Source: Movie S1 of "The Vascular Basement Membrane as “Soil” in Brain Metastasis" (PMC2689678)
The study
The authors ask which parts of the brain metastatic tumour cells interact with, using mouse models, human specimens, live brain slices and tissue sections.

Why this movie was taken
It belongs to an ex vivo assay in which tumour cells are plated onto acutely isolated, living adult mouse brain slices, so that they have access to both blood vessels and neural tissue. Here A7 human melanoma cells (red; the paper says A7 cells were labelled with the vital dye CMRA in this assay) lie on a slice from a SCID mouse. Vessels are stained live with GS-IB4 lectin, Alexa 488 (green); the caption says there is a large exposed vessel in the centre. Neural tissue is not labelled. No drug or antibody treatment is mentioned. Single panel; each frame is a 2D projection of a confocal z-stack. Stacks were taken every "3 m" (presumably 3 min); the caption mentions 30 minutes, but the file has about 18 distinct frames, so exact timing is unsure. No clock or scale bar is visible in the first and last frames.

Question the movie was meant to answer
What do individual tumour cells do, in shape and position, after being placed on a live brain slice?

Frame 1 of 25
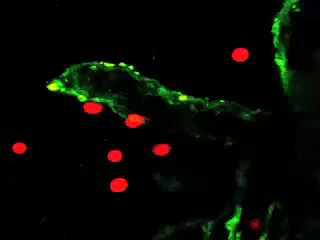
The A7 melanoma cells have been given a choice of surfaces that cells arriving by blood do not have: on a cut brain slice, both vessel walls and neural tissue lie exposed. GS-IB4 lectin outlines the vessels because it binds galactose-ended sugars on mouse endothelium and its basement membrane. The dark ground between vessels is unlabelled neural tissue, packed with neurons, glia and their processes. Normally an arrested tumour cell meets endothelium first, then the vascular basement membrane, whose laminins and collagen IV engage integrins, and only then the parenchyma. A7 cells are known from other work as a melanoma line with filamin A restored, giving them a firm actin cortex and the ability to crawl. The test is whether they adhere, spread or migrate, and on which substrate.

At present most cells look unspread: of eight CMRA-loaded cells, most are smooth and round to oval, as expected of recently suspended cells held by cortical tension. Two lie along the lower wall of the large opened vessel. One of these overlaps the lectin signal and has a small pointed edge along the wall, possibly an early protrusion, though a projection cannot prove contact. The others lie away from labelled wall, apart from a dim one, probably deeper, between two smaller vessels.

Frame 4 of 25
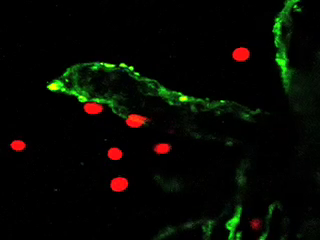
The melanoma cells are still settling, and cells on the vessel wall hold their place better than some lying off it. The two cells along the opened vessel keep their position relative to the lectin-stained endothelium, as expected if they have begun to adhere, perhaps through integrins. The pointed edge on one persists without clear growth, so it is not yet spreading.

Off the labelled wall, the outermost cell moves about a fifth of its diameter and the upper of the two round cells below the opening slightly less, in roughly the same direction and without changing outline. With no leading protrusion visible, weakly held cells drifting or rolling in the medium, or local settling of the slice, seem likelier than crawling. The other bright off-vessel cells barely move, so vessel contact alone does not explain who stays put. The oval cell beside that pair has already lost about a fifth of its CMRA signal and narrowed, while the pair stays bright; it may be leaving the imaged depth, thinning or losing dye.

The shift comes in one step between two successive stacks, so it took about 3 min if the stated interval is right.

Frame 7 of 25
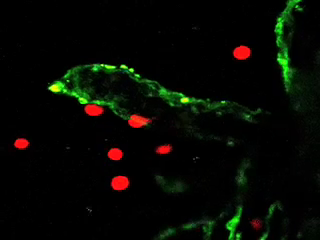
The melanoma cell overlapping the vessel wall may be starting to polarise. Its body edges slightly along the lectin-stained wall toward its pointed end, a little further than the vessel itself moves, and its outline becomes more wedge-shaped. Actin-driven protrusion with new integrin contacts on endothelium or exposed basement membrane could do this, but one small step cannot establish crawling. Its neighbour on the wall stays oval and moves roughly with the vessel, so contact with the wall has not triggered spreading in every cell.

The living slice is also settling or swelling unevenly: the large vessel shifts while the small lower vessels barely do, and deeper lectin-stained segments brighten. The off-vessel cells do not follow the large vessel, so its movement does not account for theirs. The outermost moves almost a third of its diameter, differently from its neighbours and without a protrusion, so it is probably loosely attached. The oval cell below the opening becomes narrower and slanted and loses about another quarter of its CMRA signal while its neighbours keep theirs. Rolling alone should not lower a cell's total signal in a projection, so partial loss from the imaged depth, extreme thinning or loss of dye is likelier.

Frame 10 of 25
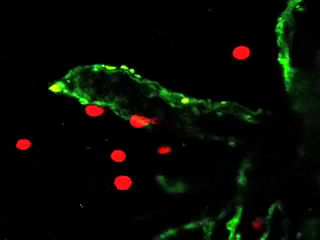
The melanoma cell on the opened vessel is now extending a protrusion, which strengthens the case that it has polarised. Its pointed end lengthens into a dim, ragged tip reaching roughly a third of a cell diameter beyond the body, while the body edges the same way and the lectin-stained wall barely shifts. Actin polymerisation pushing the membrane forward, with integrin contacts resisting slippage, would probably produce this. The tip is dim because a thin process holds little CMRA. It points along the vessel but slightly toward the opened interior, so its exact substrate is unclear. The neighbouring wall cell remains oval and moves only with the vessel.

Off the vessel, the two round cells below and the outermost cell shift in roughly the same direction without protrusions. With the vessels nearly still, drift of weakly attached cells still explains this best. The slanted cell becomes flatter and smaller and loses about a third of its remaining CMRA signal, perhaps leaving the imaged depth or losing dye.

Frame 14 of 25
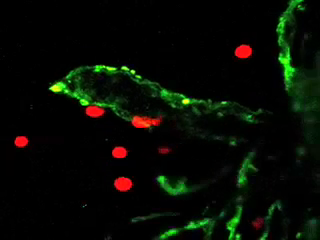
The melanoma cell on the opened vessel appears to be moving cell contents into its protrusion, making a transient probe less likely. The ragged tip becomes broader and brighter with CMRA, reaches slightly farther along the vessel, and is now nearly continuous with the body. The rear also edges forward by slightly more than the wall moves. Cytoplasm is probably following the actin-driven front, with myosin contraction perhaps helping the rear, but net travel is still small. The neighbouring wall cell stays oval and moves with the vessel.

The off-vessel cells stay round, and the two below the opening slide together toward the polarised cell's leading side, then most of the way back in the next stack; the outermost joins only the return. Reversal within minutes, without protrusions, fits loosely held cells being pushed by medium or yielding tissue, and not directed crawling.

Deeper lectin-stained vessels sharpen late in the interval, so the slice or imaged depth has shifted. The protrusion had already thickened before this, so refocusing alone cannot explain it. The slanted cell had also lost half its remaining CMRA signal before the vessels sharpened, leaving depth change of that cell or dye loss as possibilities.

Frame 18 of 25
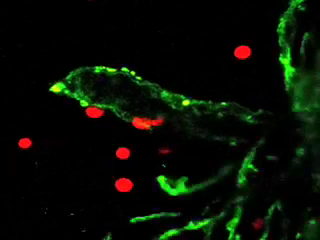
The polarised melanoma cell is consolidating its protrusion rather than making a new one. The ragged tip has become a smoother arm, evenly filled with CMRA and continuous with the body, and it reaches only slightly farther along the opened vessel. The rear edges forward very little, so the cell is lengthening more than travelling. This fits cytoplasm filling an actin-supported process while the rear remains attached, probably through integrins. The neighbouring wall cell stays oval and shifts only with the vessel.

Off the vessel, the outermost cell and the upper of the two round cells below the opening each move about a quarter of a diameter in the same direction, without protrusions; the cell beneath hardly moves. Differing grip on the slice, with passive displacement, still explains this best.

Small lectin-stained vessels brighten abruptly, so deeper tissue has probably entered the imaged depth. The slanted cell nevertheless thins and dims, which makes simple sinking less likely: it may now lie above that depth or be losing dye.

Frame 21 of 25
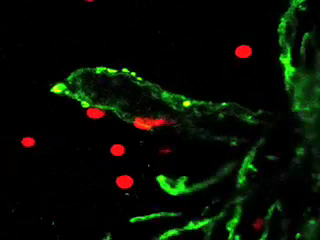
The polarised melanoma cell has resumed protruding after the filling phase, so its elongation looks stepwise: a thin front advances, then cytoplasm follows. The arm that had just filled now carries a new dim, tapered tip, extending the cell along the opened vessel by more than half a round cell's diameter. Renewed actin assembly at the front probably drives this. Neighbouring vessels keep their brightness and the wall shifts only slightly, so refocusing or tissue drift is an unlikely cause. The rear moves little more than the wall does, so the cell is still stretching rather than translocating, presumably held by rear adhesions. The tip lies where lectin signal is faint, so I cannot tell whether it follows vessel wall or exposed tissue.

The neighbouring wall cell remains oval and moves with the vessel. The off-vessel cells stay rounded and shift in different directions; the outermost now moves toward the vessel without a protrusion, more consistent with loose attachment than with guided migration. Another CMRA-loaded cell drifts partly into view.

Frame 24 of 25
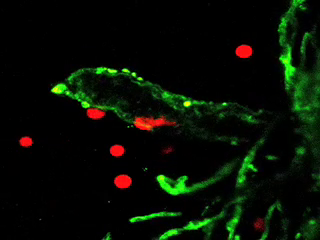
The polarised melanoma cell is again filling the process it had just extended, a second round of the protrude-then-fill pattern. The dim tapered tip brightens with CMRA by about a third or more and becomes more continuous with the arm but hardly advances. The side of the arm facing the vessel interior is faintly stained, as it was before this tip appeared, so I see no clear new side branch. Cytoplasm is probably following the actin-built front. The rear keeps its place on the lectin-stained wall, so the cell is still elongating rather than translocating. Deeper vessels brighten much less than the tip does, so refocusing is unlikely to be the whole cause.

The neighbouring wall cell remains oval and still. The outermost cell rounds up slightly and slips back, which further weakens any case for attraction toward the vessel. The lower round cell shifts slightly, and the cell at the margin leaves view, both consistent with weak attachment. The slanted cell looks less flat, but its total CMRA signal keeps falling, so it is not recovering.

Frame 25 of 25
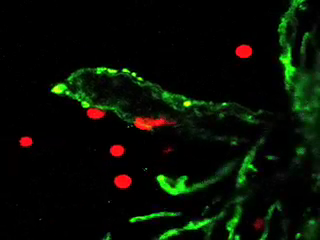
The melanoma cells did not visibly change over this last interval. The polarised cell keeps its rear on the lectin-stained wall and its filled arm and tapered tip at the same reach, while the other cells hold their positions. The slightly fainter dim cell and deeper vessels are within image variation, and this is probably a repeat of the same stack, so the stillness does not show that protrusion has stopped.

Over the whole movie, one of the two cells on the opened vessel elongated along it by repeated protrusion and filling, with little net travel of its rear. The bright cells away from labelled vessel stayed rounded and only drifted. This fits vessel wall, perhaps endothelium or exposed basement membrane acting through integrins, supporting adhesion and spreading better than neural tissue. However, the second wall cell stayed oval, so contact was not sufficient within this time, and one responding cell cannot establish a preference or identify the adhesion molecules.

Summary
A melanoma cell that binds a surface must turn adhesion into spreading: actin pushes the front forward, integrin contacts probably hold it, and cytoplasm follows. The movie holds ten different stacks, each repeated two or three times, so at 3 min per stack it spans about 27 min, in agreement with the caption's 30 min. At the start most A7 cells are unspread, two of them along the opened vessel. By frame 7 (about 6 min) one vessel cell becomes wedge-shaped, and by frame 14 (about 15 min) it fills a protrusion with CMRA. It extends a new tip by frame 21 (about 24 min), which persists to the end. The cell lengthens about 1.7-fold; its front gains more than a round cell's diameter on the wall, its rear only about a quarter. Its neighbour stays oval. Most cells off labelled vessel stay round. Though their small steps varied and sometimes reversed, their net displacements share a direction partly opposed to the vessel's, which favours passive drift or uneven tissue movement.

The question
The movie answers partly. Placed on a living slice, one A7 cell on the opened vessel polarises and elongates roughly along it (frames 7, 14, 21 and 25), while its rear mostly stays put. The other vessel-associated cell remains oval and moves with the wall (frames 1–25). Bright cells away from labelled vessel remain rounded and shift without visible protrusions. Shape and position are therefore clear for individual cells, but substrate preference is not: only one cell responds, its tip reaches faintly stained territory, and neural tissue is unlabelled. The movie suggests that vessel can support spreading, in line with other work in which melanoma cells implanted in mouse brain elongated along the outer surface of lectin-stained microvessels (PMC4822155); it does not show that neural tissue cannot, or which adhesion molecules act.

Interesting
1. Two neighbouring cells on one vessel behave differently. They may touch different surfaces, such as endothelium versus exposed basement membrane, or differ in adhesion or viability. The difference is clear, its cause unknown. Laminin or collagen IV staining, an actin reporter and integrin-blocking antibodies on many cells would test this.

2. One cell below the opened vessel loses CMRA signal in every new stack from frame 4 on, about four-fifths by frame 12 and nearly 95% by frame 25, while the two round cells beside it stay within about a tenth of their starting brightness. It may be dying and losing dye, leaving the imaged depth as the slice shifts, or spreading very thinly. The dimming is certain, the explanation is not; general bleaching is ruled out by its neighbours. Full z-stacks with a membrane label and a death dye would separate these.

3. Small spots on the vessel wall carry both signals from frame 1 and move with it. They could be perivascular macrophages, which GS-IB4 can also bind, containing autofluorescent material or CMRA-labelled debris. Lectin bleeding into the CMRA channel is also possible: the spots are roughly three times brighter there than equally saturated stretches of other vessels, but saturation hides how much more lectin they hold. My confidence is low. Slices without tumour cells, single-dye controls and CD206 staining would help.

